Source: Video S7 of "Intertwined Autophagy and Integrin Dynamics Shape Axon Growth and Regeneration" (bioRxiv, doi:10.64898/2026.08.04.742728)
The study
The authors culture pieces of dorsal root ganglia from adult mice for three days on laminin, cut the axons that grow out with a needle, and film autophagic vesicles and β1 integrin in the last 100 µm or so of the axons.

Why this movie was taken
It belongs to the injury experiment, in which axons were filmed right after the cut and again two hours later. From its place in the text, this is most likely the recording right after the cut. The mice carry RFP/EGFP-tagged LC3, which marks autophagic vesicles: autophagosomes are red and green, autolysosomes red only. One channel is shown, dark on a light background, probably RFP; the file does not say. Spinning disk confocal, one frame per second, clock 0 to 119 s, scale bar 25 µm. Printed labels name three axons REGENERATING, RETRACTING and STATIC, classes given afterwards from length change over two hours (5 µm threshold).

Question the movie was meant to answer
How do the labelled vesicles and axon ends behave over these two minutes, and does this differ between the three axons?

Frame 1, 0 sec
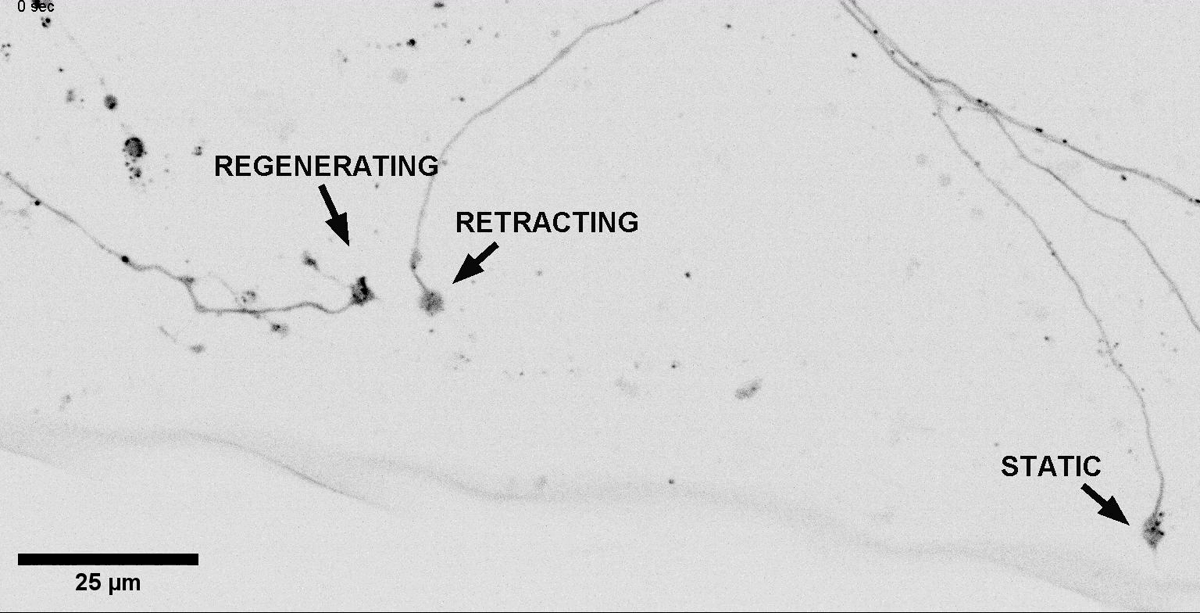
These are sensory axons from adult mouse dorsal root ganglia, growing on laminin, which they grip through integrins, including those with the β1 subunit. In other neurons, autophagosomes form largely in the distal axon, enclose membrane and protein, and are carried by dynein toward the cell body, fusing with lysosomes on the way. RFP survives acidity while EGFP is quenched, so if this channel is RFP, it shows autophagosomes and autolysosomes together and cannot separate them. The weaker, even signal along the shafts is probably cytosolic LC3.

Cutting an axon lets calcium in and breaks down the local cytoskeleton; the stump must reseal, then rebuild a growth cone, stall or retract. The experiment asks whether autophagic vesicles behave differently across these outcomes.

All three labelled axons now end in swellings about 3–4 µm wide. The later-regenerating tip holds the densest LC3 cluster, and fine side processes with small, LC3-containing ends lie along its distal shaft. The retracting tip is more diffuse, with a second swelling just behind it; the static tip contains several distinct puncta. The faint band beyond the tips may be the needle track, and the isolated rounded bodies are probably fragments of severed axons. One frame cannot show transport or growth.

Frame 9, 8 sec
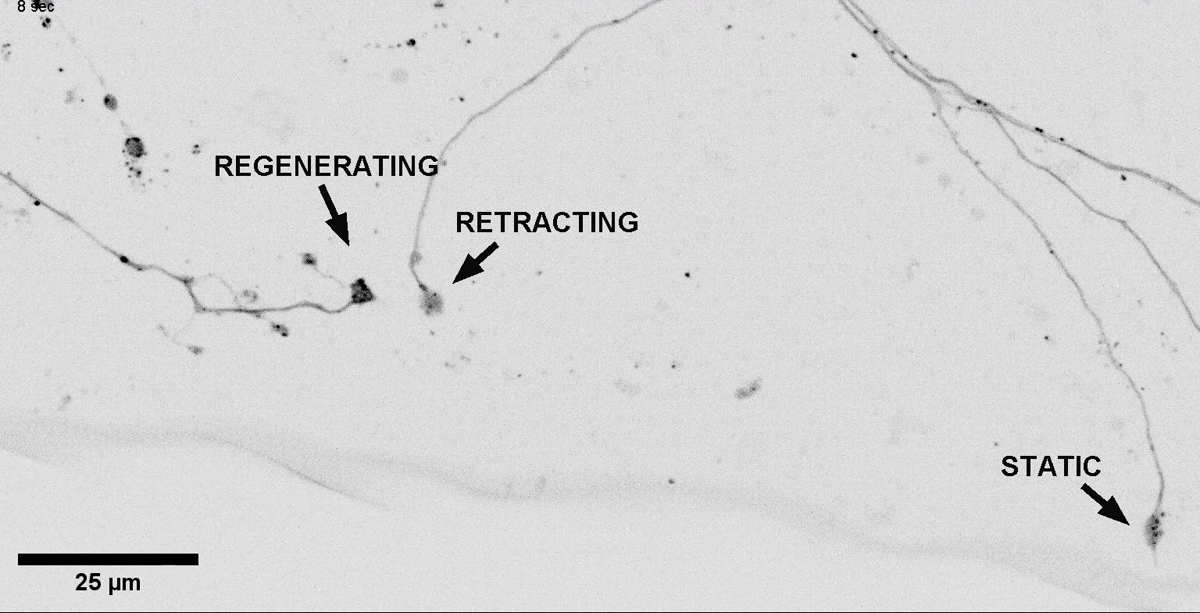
LC3 vesicles are already travelling both into and out of the cut endings, so microtubule tracks still reach close to the injury. In the later-retracting axon, one leaves the distal edge of the proximal swelling and travels about 3 µm down the neck to the mouth of the terminal swelling, fast at first, then hesitating around 3–6 s. Both swellings stay in place, so the vesicle moved along the neck rather than with the axon. Kinesin probably drives it. A second vesicle, more than 50 µm back in the same shaft, also moves tipward by about 4 µm.

The static axon does the opposite. From about 2 s a small vesicle passes from its neck into the shaft and lies some 11–12 µm behind the ending by 8 s, about 1.4 µm/s toward the cell body, as dynein would carry it. In other neurons this is the usual route of distal autophagosomes [PMC9768381].

In the regenerating axon, vesicles reshuffle within the tip without a clear run out, and two dense shaft puncta hardly move. No axon end measurably advances or withdraws.

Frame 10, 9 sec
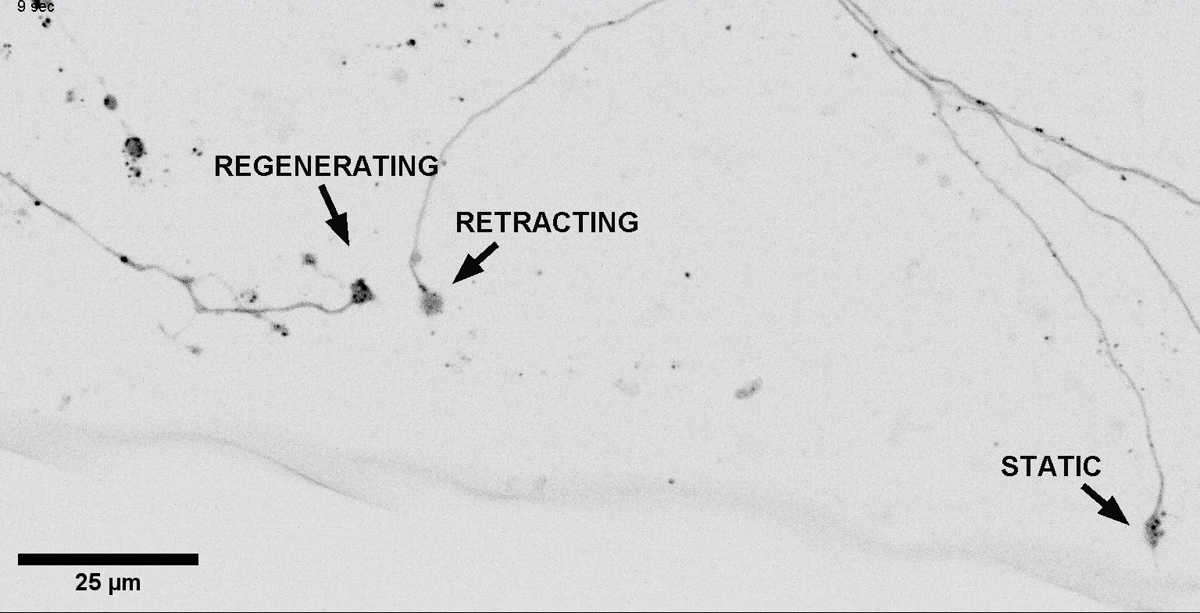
Transport continues in the retracting axon, while the vesicle that left the static ending pauses. Far back in the retracting shaft, more than 50 µm from the tip, the LC3 vesicle seen moving tipward advances by more than half a micrometre in this second, as a kinesin-driven cargo would. At the mouth of the terminal swelling the other tipward vesicle creeps on slightly, and none comes back up the neck. In the static axon, the exported vesicle stays about 12 µm behind the ending, and such pauses are common in motor-driven transport.

In the regenerating axon, the dense punctum behind the branched region stays put, so it is probably anchored, stalled or simply paused. Puncta shift inside the terminal swelling while its outline holds. That fits vesicles jostling within a crowded, resealing stump, but small changes in focal height would look similar. Puncta in the ring-like side ending look sharper, which a single frame cannot separate from flicker. The three ends still do not diverge.

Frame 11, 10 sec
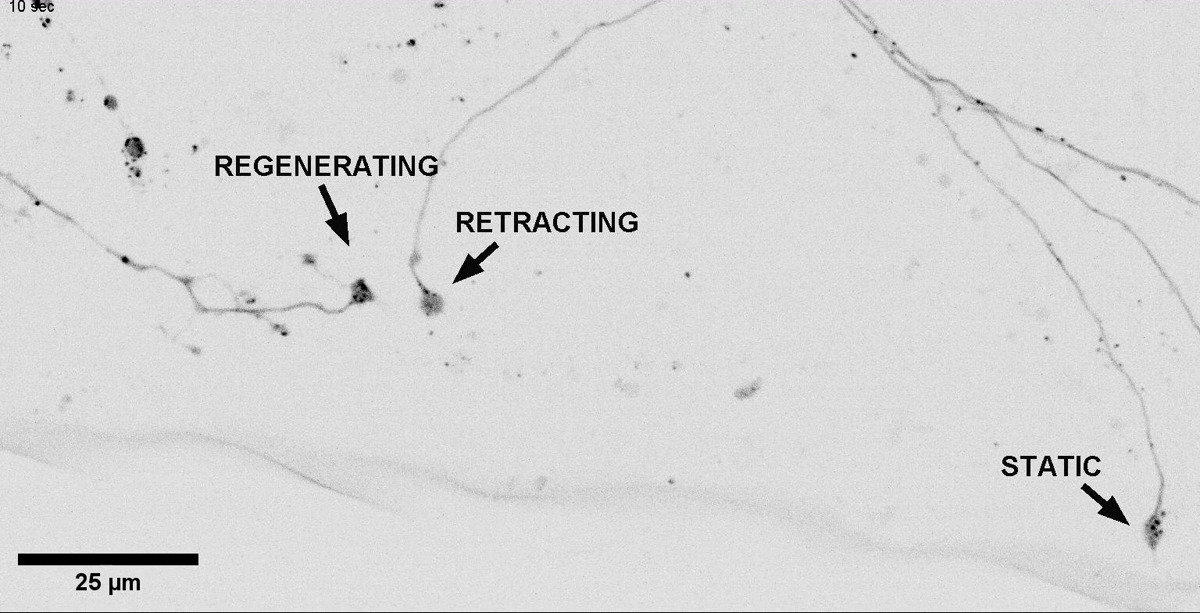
The retracting axon is about to take a vesicle into its cut ending. The dense LC3 punctum at the foot of its neck moves another half micrometre or so to the edge of the terminal swelling, leaving a fainter punctum behind in the neck. This continues the tipward run from the proximal swelling, so the ordered track probably reaches the mouth of the stump. The fainter one may have separated from it, or have been hidden beside it.

Farther back in the same shaft, the other vesicle also moves tipward, by about 1 µm in this second. In the static axon, the exported vesicle remains paused about 12 µm behind the ending.

In the regenerating axon, puncta change position within the ring-like side ending and the main tip, with no export into the shaft. The dense punctum farther back remains still. None of the three ends advances or withdraws, so their later outcomes are not yet distinguishable.

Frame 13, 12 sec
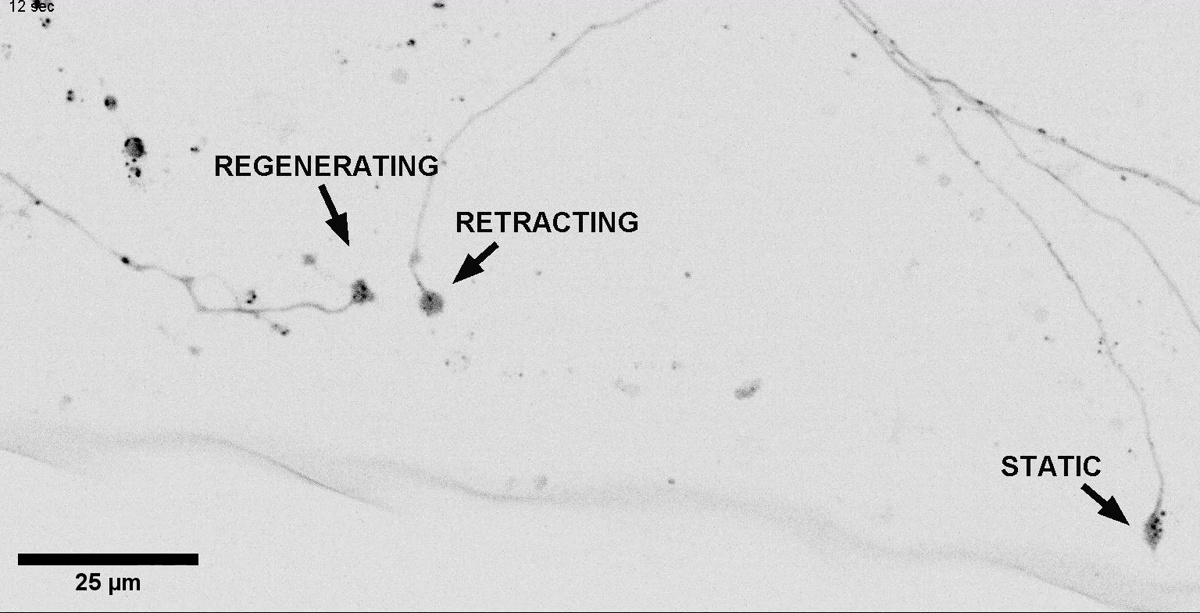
The retracting axon imports an LC3 vesicle into its ending. The dense punctum that ran down the neck crosses the mouth of the terminal swelling at 11 s and lies inside it at 12 s, after travelling about 5 µm since the start. Material is therefore delivered into a stump that will later withdraw. The fainter punctum stays behind in the neck. Far back in the same shaft, the other tipward vesicle slows about 50 µm from the tip.

The focal height also shifts: the thin shafts and side processes of all three axons fade together, while rounded bodies keep their contrast. The axons probably lie flat on the laminin, with the swollen parts standing higher. The rounder, denser look of the retracting swelling may owe something to this, and the ring-like ending's compact puncta need not mean new autophagosomes.

The dense punctum farther back in the regenerating shaft stays put, and no axon end measurably advances or withdraws.

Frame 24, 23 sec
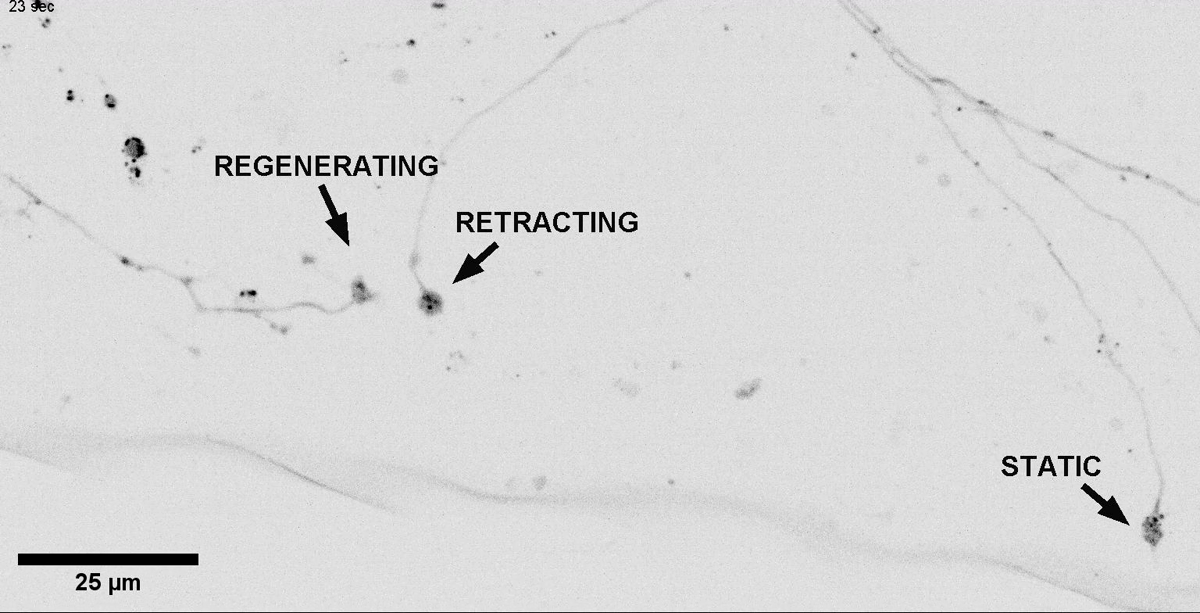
LC3 vesicles keep moving along the shafts while the endings hold their places. In the retracting axon, the imported vesicle joins distinct puncta that shift about inside the terminal swelling. The vesicle far back in its shaft reverses at about 12 s and goes some 4 µm toward the cell body by 23 s. The same vesicle runs both ways within seconds, so kinesin and dynein probably act on it in turn. In the static axon, the exported vesicle leaves its pause at about 14 s and probably continues toward the cell body, although it becomes faint.

The ring-like body beside the regenerating axon stays put while its puncta separate, fade, form a partial ring around 21 s and lie side by side at 23 s. That suggests vesicles diffusing in a fluid-filled swelling, or a loosely attached body rotating, rather than motor-driven transport.

The regenerating tip dims abruptly at 23 s along with the thin shafts, so focus explains this better than vesicle export or degradation. Its dense shaft punctum remains nearly fixed. None of the three ends measurably advances or withdraws.

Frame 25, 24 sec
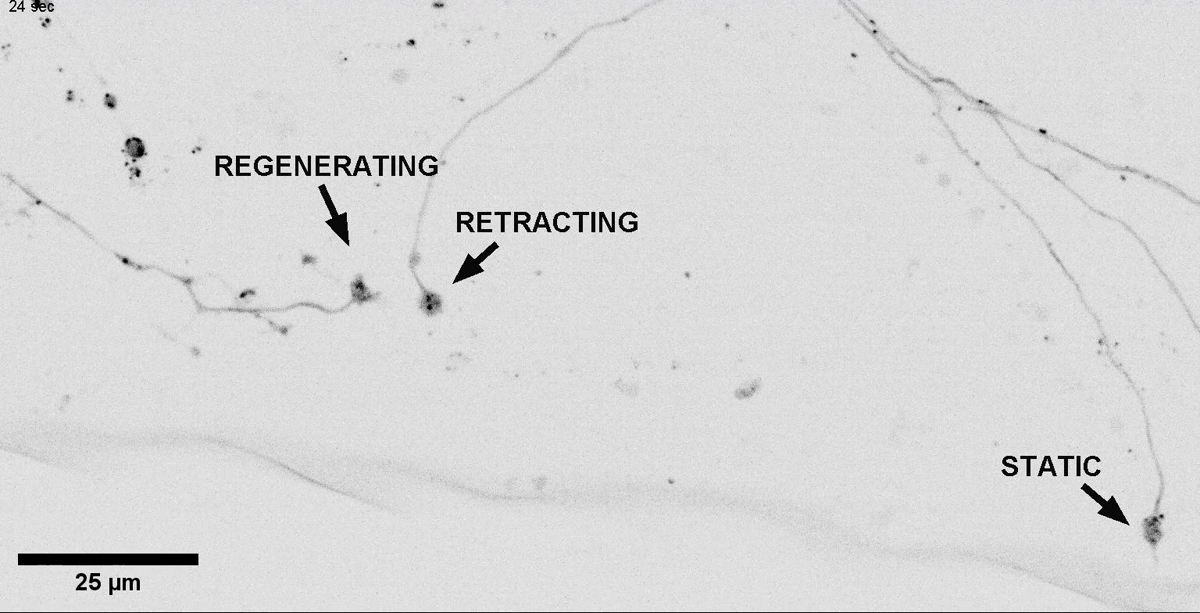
The regenerating axon has kept its LC3 vesicles: its tip is dense again one second after dimming, too fast for new autophagosomes to form or for vesicles to be reimported. The shafts and side processes of all three axons strengthen at the same moment, which supports focus as the cause of the dimming at 23 s.

With the thin parts sharp again, a faint process arches from the regenerating axon's branch point toward the ring-like body, and another thread runs from a separate small ending toward the main tip. These bodies are therefore probably swollen ends of fine side branches rather than loose debris. In the ring-like one, the two side-by-side puncta now form a short arc, more of the back-and-forth rearrangement within a confined space.

The retracting axon's terminal swelling keeps its cluster of puncta, and none can be followed into the neck. The dense punctum farther back in the regenerating shaft stays put, and none of the three ends advances or withdraws.

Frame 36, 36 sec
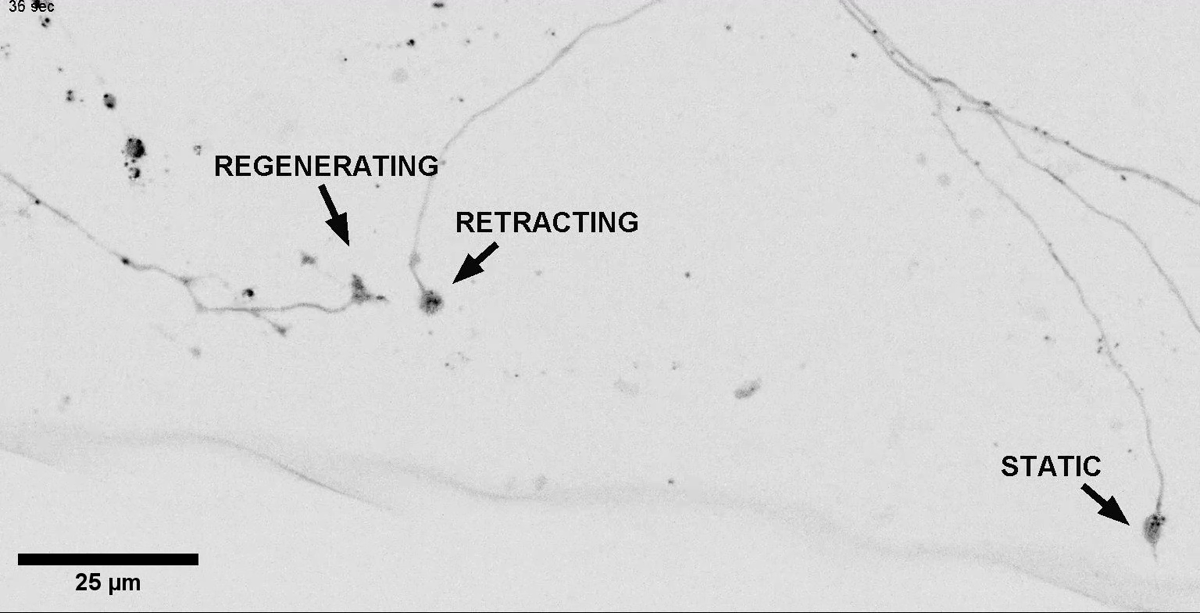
The regenerating axon now shows the first change in shape at any of the three ends: its tip extends a short process from the side facing the retracting axon. A faint stub is already there at 24 s. By about 30 s it carries a dense LC3-positive spot, and by 36 s it reaches roughly 1 µm farther, about 0.1 µm/s, while the shaft stays in place. Actin-driven protrusion is a likely cause, as at growth cones elsewhere. Such processes often withdraw, so this is not yet regeneration.

The tip behind it narrows, its far corner is drawn into a point, and its LC3 signal falls by about a fifth. The axon's own shaft and the other two swellings barely change, so vesicles or LC3-rich cytoplasm have probably dispersed, or the tip has tilted out of focus. No vesicle is seen leaving. A small one in the distal shaft instead moves about 2.5 µm tipward at 25–29 s, to the base of a side process.

In the retracting shaft, the far-back vesicle continues toward the cell body. The side-branch body keeps rearranging in place, and both other swellings hold position.

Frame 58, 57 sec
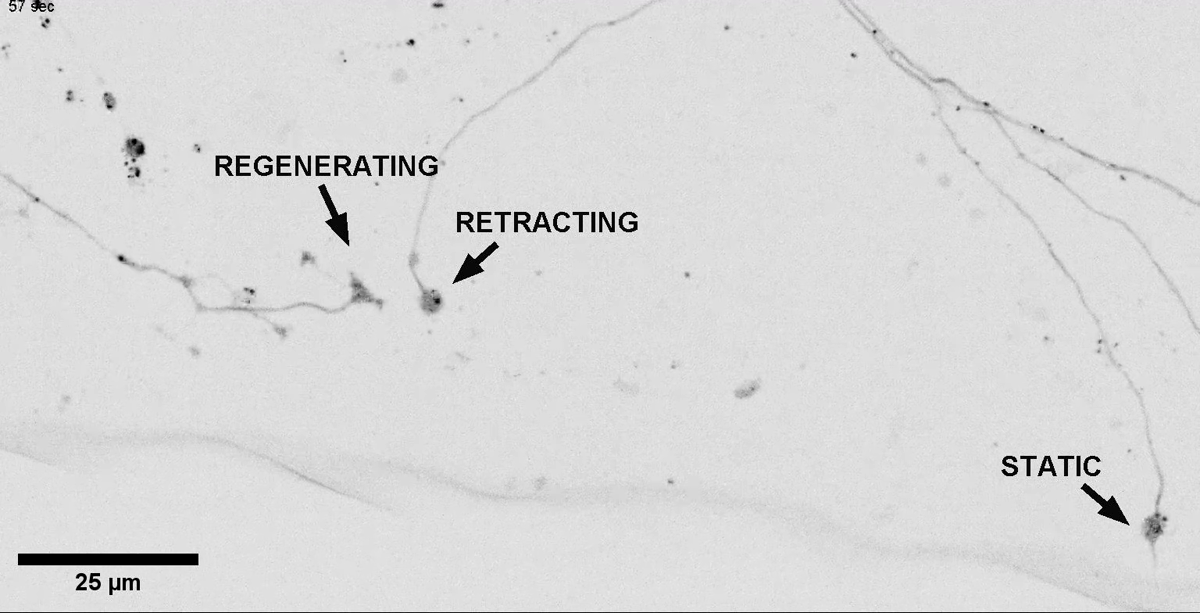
The regenerating axon stops lengthening its new process and consolidates it. The process bends at its end by about 42–46 s and finishes slightly shorter than at 36 s, while its base thickens. Cytoplasm carrying diffuse LC3 has probably filled the base, and actin remodelling could explain the bend. The tip looks more like a small growth cone than a sealed bulb, but it has not advanced steadily.

The dense shaft punctum rocks by about half a micrometre, then steps some 0.7 µm toward the cell body in the last two or three seconds. It is therefore not rigidly anchored, and motors probably engage it intermittently.

In the retracting shaft, the far-back vesicle has turned again and is about 4 µm nearer the tip by 57 s than at 42 s. The terminal swelling keeps its place, with a dense punctum at one edge. In the static axon, a vesicle comes briefly into the neck around 39–42 s without travelling on, and a fine thread persists beyond the swelling. The side-branch body's dense cluster spreads into smaller puncta, still confined.

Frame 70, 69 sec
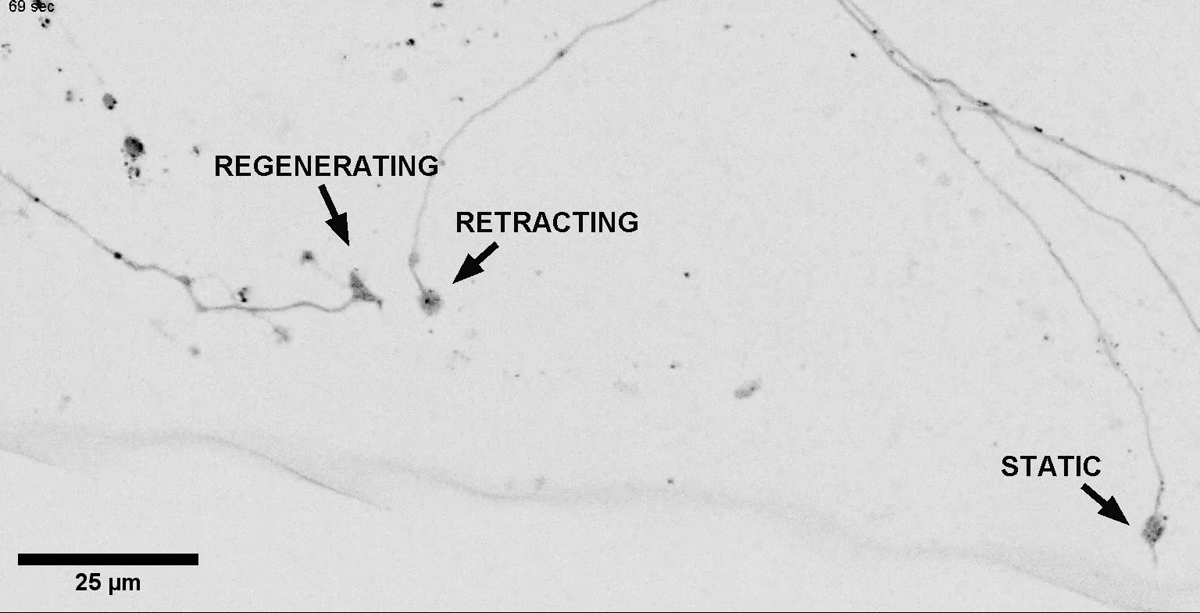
The static axon sends an LC3 vesicle out of the region of its ending. A small punctum appears at the neck at 67 s and lies about 6 µm behind the swelling's centre by 69 s, some 1.5 µm/s toward the cell body, as expected for dynein. A stump that will neither grow nor retract thus still connects to a working track.

In the retracting axon, the far-back vesicle runs about 8 µm tipward between 58 and 66 s, at roughly 1 µm/s, and stops some 44 µm behind the tip. Opposite transport is therefore running in the two axons at once. Inside the retracting swelling, a dense punctum shifts from the edge toward the centre, while the swelling itself holds position.

The regenerating axon keeps its growth-cone-like tip without net advance: its lateral process thins and perhaps shortens slightly. The dense punctum in its shaft gains about half a micrometre toward the cell body, still far slower than sustained transport.

The side-branch body cycles through a compact punctum, a faint ring and another dense punctum, still without visible export.

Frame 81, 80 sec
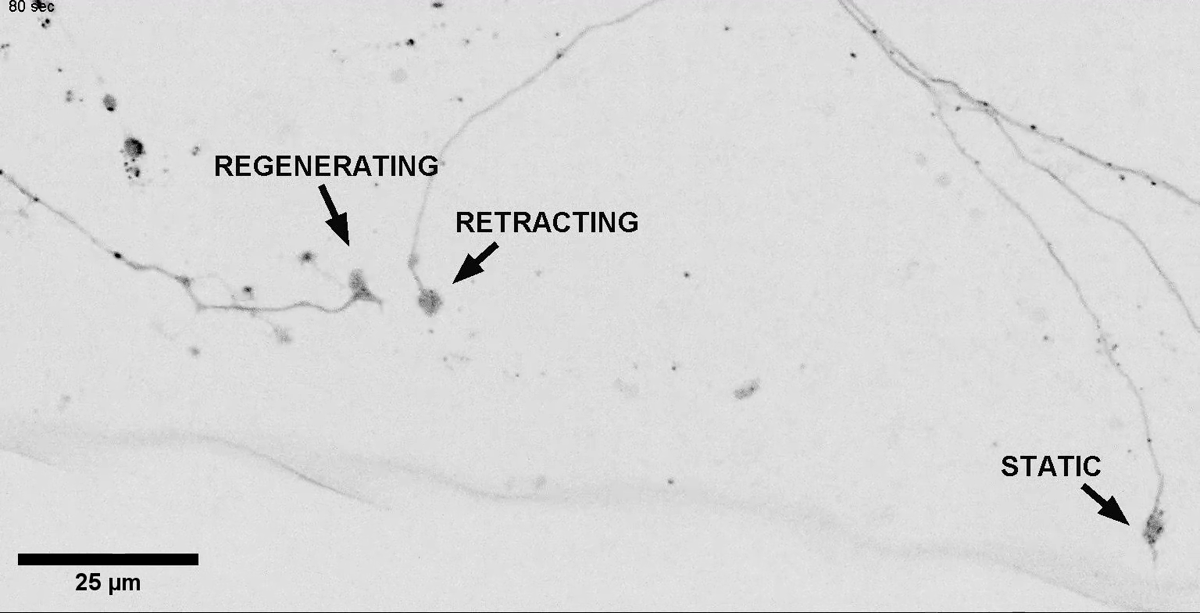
The static axon's exported LC3 vesicle moves stepwise toward the cell body. It slows about 7–8 µm behind the swelling's centre at 71–75 s, then runs on to 12–13 µm by 80 s, about 1 µm/s while moving. Its path can be followed through the pause, so this is one vesicle, probably carried by dynein that releases or stalls and then re-engages.

In the retracting axon, the vesicle that ran tipward rests about 44 µm behind the tip, shuffling by less than 1 µm. The dense punctum inside the terminal swelling moves from the centre toward the far edge at 70 s and is gone at 71 s, leaving a more even swelling. It leaves no trace in the neck, so it probably dropped out of focus.

The regenerating tip keeps its lateral process, while its opposite corner looks blunter, without net advance. Its dense shaft punctum stops creeping, and a much fainter vesicle farther back probably runs past the more proximal dense one toward the cell body. Puncta in the side-branch body spread, then gather again, still confined. No end measurably advances or withdraws.

